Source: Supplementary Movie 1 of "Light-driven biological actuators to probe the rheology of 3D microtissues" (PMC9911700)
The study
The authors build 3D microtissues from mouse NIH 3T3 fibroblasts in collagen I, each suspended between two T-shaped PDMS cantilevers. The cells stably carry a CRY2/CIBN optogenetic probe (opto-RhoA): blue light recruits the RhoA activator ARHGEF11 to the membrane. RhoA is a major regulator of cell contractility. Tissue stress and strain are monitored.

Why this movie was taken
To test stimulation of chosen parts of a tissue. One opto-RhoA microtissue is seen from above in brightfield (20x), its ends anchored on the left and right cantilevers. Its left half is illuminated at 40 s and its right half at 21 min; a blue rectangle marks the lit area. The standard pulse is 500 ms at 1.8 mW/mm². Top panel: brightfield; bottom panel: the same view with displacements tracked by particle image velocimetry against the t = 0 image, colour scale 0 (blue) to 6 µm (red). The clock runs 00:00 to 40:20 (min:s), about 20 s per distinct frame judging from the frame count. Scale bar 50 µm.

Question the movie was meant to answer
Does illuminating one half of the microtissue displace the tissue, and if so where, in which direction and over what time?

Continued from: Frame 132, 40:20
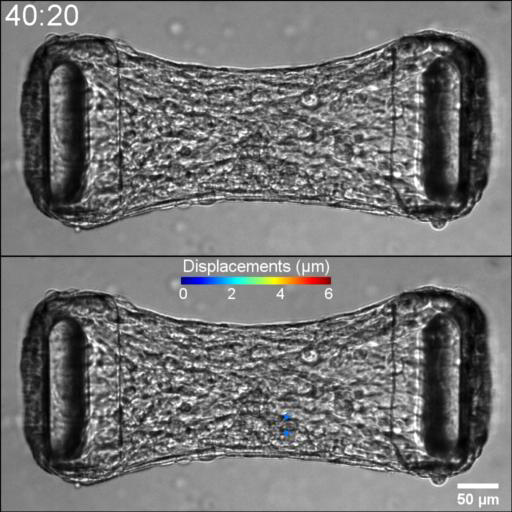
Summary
This microtissue is a pre-stressed cable. Fibroblasts pull on collagen and on each other, and two bending cantilevers balance that pull. Blue light should recruit ARHGEF11, activate RhoA and raise myosin II tension, though only movement is visible here. After the left half was lit at 00:40, it began to shorten by 01:00 and drew the unlit half and both caps toward a nearly still zone inside the lit half. The caps peaked at about 03:20–04:20, held until about 05:00 and then recoiled, while cells just past the waist moved on until 05:00–05:40. The caps had regained their separation by 16:20, but the lit half was still about 1% short at 20:00. After the right half was lit at 21:00, the pattern switched sides by 21:20. The caps peaked at about 24:20, the waist at 25:20–26:00. The caps were almost home by 36:20, and about 1% shortening remained at 40:20. Fading CRY2–CIBN, RhoA and myosin activity probably ended each contraction, while elastic recoil restored most of the length. The inward-curved edges show that resting tension persisted.

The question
Yes, clearly for this one tissue: lighting either half displaces nearly the whole tissue along its long axis. At 02:20, the left cap moves right by up to about 6 µm while the unlit right half moves left by up to about 5 µm; cells past the waist later reach about 7 µm. At 23:20, the motion converges inside the right half, and the unlit left half moves right by about 7 µm, later more than 8 µm near the waist. Shortening is concentrated where light fell, 7–8% in the core of the lit half, while displacement spreads to both anchors. Movement starts within 20 s, peaks after about three minutes at the caps and five near the waist, and largely recovers in 15–20 minutes. The two responses in this tissue match closely, but the molecular cause and force values are not tested here. The displacement map hides values above 6 µm and below about 1.3 µm, and appears to use a new zero from 20:20.

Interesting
1. The unlit half reaches about 2.5% stretch while the caps are already recoiling, and still holds 1.5–2% some nine to ten minutes after either pulse. A second tissue from the same study, lit on its left half, also keeps its unlit half stretched after its caps recoil. Delayed viscoelastic recoil of collagen and cytoskeleton is likely (moderately sure), though altered tone in unlit cells could contribute. Stretching tissues with and without myosin inhibition, or after decellularisation, would separate matrix from cells.

2. Contraction is almost purely axial: the roughly 170 µm waist narrows by no more than about 1 µm while the lit half shortens by 5–8%. Aligned stress fibres could direct the force lengthwise, though tissue could also thicken out of view. I am fairly sure of the motion but not of its cause. Actin imaging, volumetric strain mapping and tissues with different alignment would test this.

3. The caps move unequally after the first pulse (nearly 7 and 3.5 µm) but almost equally after the second (about 5 µm each), although their combined approach is the same, about 10.4 µm. Sample drift of about 0.5 µm explains only part of this. Contact or tissue slip at a cap, or unequal stiffness, could contribute; stiffness alone does not explain the change. My confidence is low. Fiducial beads, cantilever calibration and reversing the pulse order would distinguish these.

